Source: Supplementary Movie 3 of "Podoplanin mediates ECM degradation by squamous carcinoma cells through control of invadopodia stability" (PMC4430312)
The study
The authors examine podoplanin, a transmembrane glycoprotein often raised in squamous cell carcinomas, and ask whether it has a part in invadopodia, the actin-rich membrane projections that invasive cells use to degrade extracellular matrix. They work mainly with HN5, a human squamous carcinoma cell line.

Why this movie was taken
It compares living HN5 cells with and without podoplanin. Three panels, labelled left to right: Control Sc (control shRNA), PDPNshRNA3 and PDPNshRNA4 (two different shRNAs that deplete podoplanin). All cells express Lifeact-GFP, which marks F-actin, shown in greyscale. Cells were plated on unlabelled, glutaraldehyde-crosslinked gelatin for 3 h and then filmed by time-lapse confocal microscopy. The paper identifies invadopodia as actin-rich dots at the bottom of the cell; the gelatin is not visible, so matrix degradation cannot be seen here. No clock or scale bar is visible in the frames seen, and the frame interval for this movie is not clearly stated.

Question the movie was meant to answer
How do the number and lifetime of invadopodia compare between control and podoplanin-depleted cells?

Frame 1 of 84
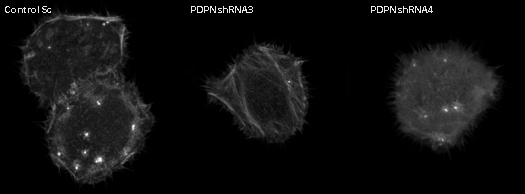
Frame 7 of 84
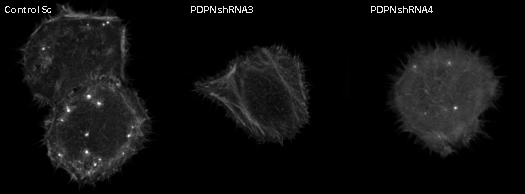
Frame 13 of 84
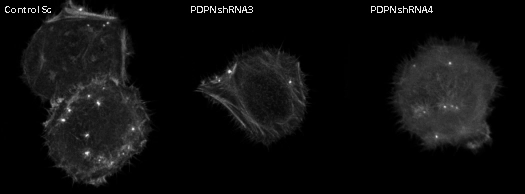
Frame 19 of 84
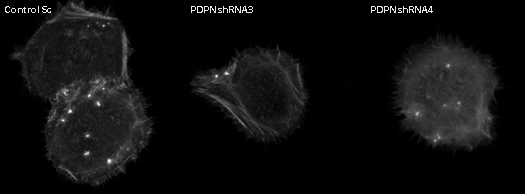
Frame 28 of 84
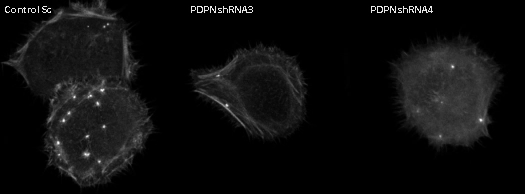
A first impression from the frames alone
Cores brighten and burst in an ordered, possibly wave-like sequence across one cell. The lower group of cores is bright at frame 1 and dim at frames 3-5, when the two upper cores are brighter. Most of the lower group brightens again around frames 8-10. The right central core then disperses at frame 12 and the lower-left core at frame 13. In a second round the upper core breaks up at frame 22, the right central core at frame 24, and the left central site carries a cloud at frames 27-29. This ordering suggests coupling between cores, for example by an excitable cortical actin or signalling wave, or by a shared limiting regulator. The notes treat each collapse as local. The right central site is bright at about frames 1, 10 and 22, which could mean a repeat of roughly ten frames, but three peaks prove no rhythm.

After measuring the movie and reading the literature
Invadopodia flare and fade; wave not shown
In one podoplanin-depleted cancer cell, bright actin spots at the cell's underside repeatedly swell, break into a small cloud and often refill, but one cell cannot show whether neighbouring spots influence each other and the burst order does not repeat like a wave.

What could not be settled comes first. Whether the cores influence one another rests on one cell, and the answer changes with the frames included. There is no z-stack and no stated frame interval for this movie, and neither other movie can test it.

The events themselves are real. In the PDPNshRNA4 cell, actin cores swell, break into a fuzzy cloud with radiating filaments, shrink and often brighten again. Traces reproduce the listed times to about one frame. The panel is never saturated and no frame is repeated. Local sharpness barely follows the cores, although upper-lower contrast correlates weakly with them (0.31-0.40), so a small tilt remains possible.

The flare-then-spread pattern is an average tendency in all four cells of the movie: the surround brightens after the core peak in 14 of 18 events in shRNA4, 33 of 49 and 21 of 33 in the two control cells, and 12 of 14 in shRNA3, more than at random times. Only a minority of single events give an unmistakable cloud. The pattern therefore does not require podoplanin loss. Events per core were commoner in the two depleted cells, as expected from the shorter lifetimes the paper reports, but two cells against two cannot establish that.

A travelling wave is not shown. The order changes from right, centre and left to left, upper, right and centre. Diffuse actin fluctuates only near cores; an injected wave was recovered only faintly, so a weak wave or one invisible to Lifeact could be missed.

Short-range coupling stays open. The four lower cores rise and fall together early on (mean r 0.20-0.38, p 0.0015-0.05). Over frames 1-34, nearer cores are more alike and lag less (p 0.001 and 0.021), even without the core that vanished at the edge. Over frames 1-26, when every core still exists, both effects disappear (p 0.21 and 0.41). Two lower cores are anticorrelated later, and the control cell gives no consistent effect. I favour local cycles of similar length at about 65%, with coupling at about 25%.

As for rhythm, only the upper region stands out, with four peaks about ten frames apart, one of them at a neighbouring core. The right core's three peaks prove nothing, as the reader said.

The paper already reports frequent actin oscillation at invadopodia and shows kymographs; Movie 3 serves lifetime and number only. Neighbour synchrony and waves are established in immune-cell podosome clusters. What remains new is the cloud detail and an unproven coupling.

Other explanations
(1) Short-range coupling or a shared local regulator: about 25%. FOR: mean r of R, C, L, B is 0.20-0.38 in frames 1-20 to 1-34, shift-null p 0.0015-0.05; without U1, frames 1-34 give rho(r, distance) -0.89, p 0.001, and rho(lag, distance) 0.61, p 0.021. AGAINST: over frames 1-26, when all five cores exist, these become -0.32, p 0.21, and -0.04, p 0.41; after frame 26 R has vanished, so the longer window includes absent cores; group chosen after looking; L and B r -0.44 at 25-60; lower control cell mean r -0.015 to 0.076, distance p 0.005-0.87 depending on window.
(2) Travelling excitable wave: about 5%. AGAINST: order not preserved; no moving diffuse actin. But the wave test is weak: an injected ring wave gave only 0.02-0.04 at long range against about 0.01 or less in the data, so a faint or non-actin wave is not excluded.
(3) Focal tilt: about 5%. AGAINST: radiating filaments and splitting cores are not simple defocus; weak correlations with lower-minus-upper contrast remain (0.31, 0.40).
(4) Bursting specific to podoplanin loss: contradicted as an all-or-none claim, since 2 of 2 control cells show such events. Rates per 100 core-frames are higher in depleted cells (6.7 shRNA4, 10.5 shRNA3, against 3.6 and 5.1), in line with shorter lifetimes, but n is two against two cells and no test is possible.

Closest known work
Nearest: PMC4430312, the source (opened), already reports actin oscillation at HN5 invadopodia; it does not describe the burst clouds or test coupling. PMC5062568 (opened, passages): dendritic-cell podosomes, neighbouring but not distant pairs have matching actin traces, and actin patterns travel; it cites first-neighbour synchrony in macrophages. Differs: dense podosome clusters, immune cells. PMC10202956 (opened, passages): several-minute podosome oscillations and wave-like coordination modelled by actin diffusion and myosin feedback; same difference. PMC4370635 (opened, passages): outward-expanding ventral actin rosettes lasting minutes in breast cancer cells; induced by ARF6 or EGF and contrasted with invadopodia. PMC4103095 (opened, passages): automated invadopodia lifetimes; no oscillation passage returned. PMC8130409 (opened): reference list cites podosome synchrony papers. PMC3507228: not in the open collection. Left as new: only the cloud detail and a possible, unproven coupling of invadopodia.

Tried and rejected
Six-core distance analysis (lag rho 0.48, p 0.046; r rho -0.80, p below 0.001) was doubted because U1 turns negative beside a moving edge; removing U1 makes frames 1-26 non-significant but NOT frames 1-34, so my first statement that the distance effect vanishes without U1 was too strong. Lag search is capped at 8 frames and several pairs sit at that cap. Rhythm: R, C, L, B not distinguishable from AR(1) noise (p 0.10-0.78); 0 of 15 control sites rhythmic, though their p values pile up near 1, so that null is conservative for them. Automatic site finding in shRNA4 kept only three sites per window, so it is no positive control for synchrony. Movie 1: four cores correlate (r 0.10-0.24) but also with whole-frame background (0.31-0.54).

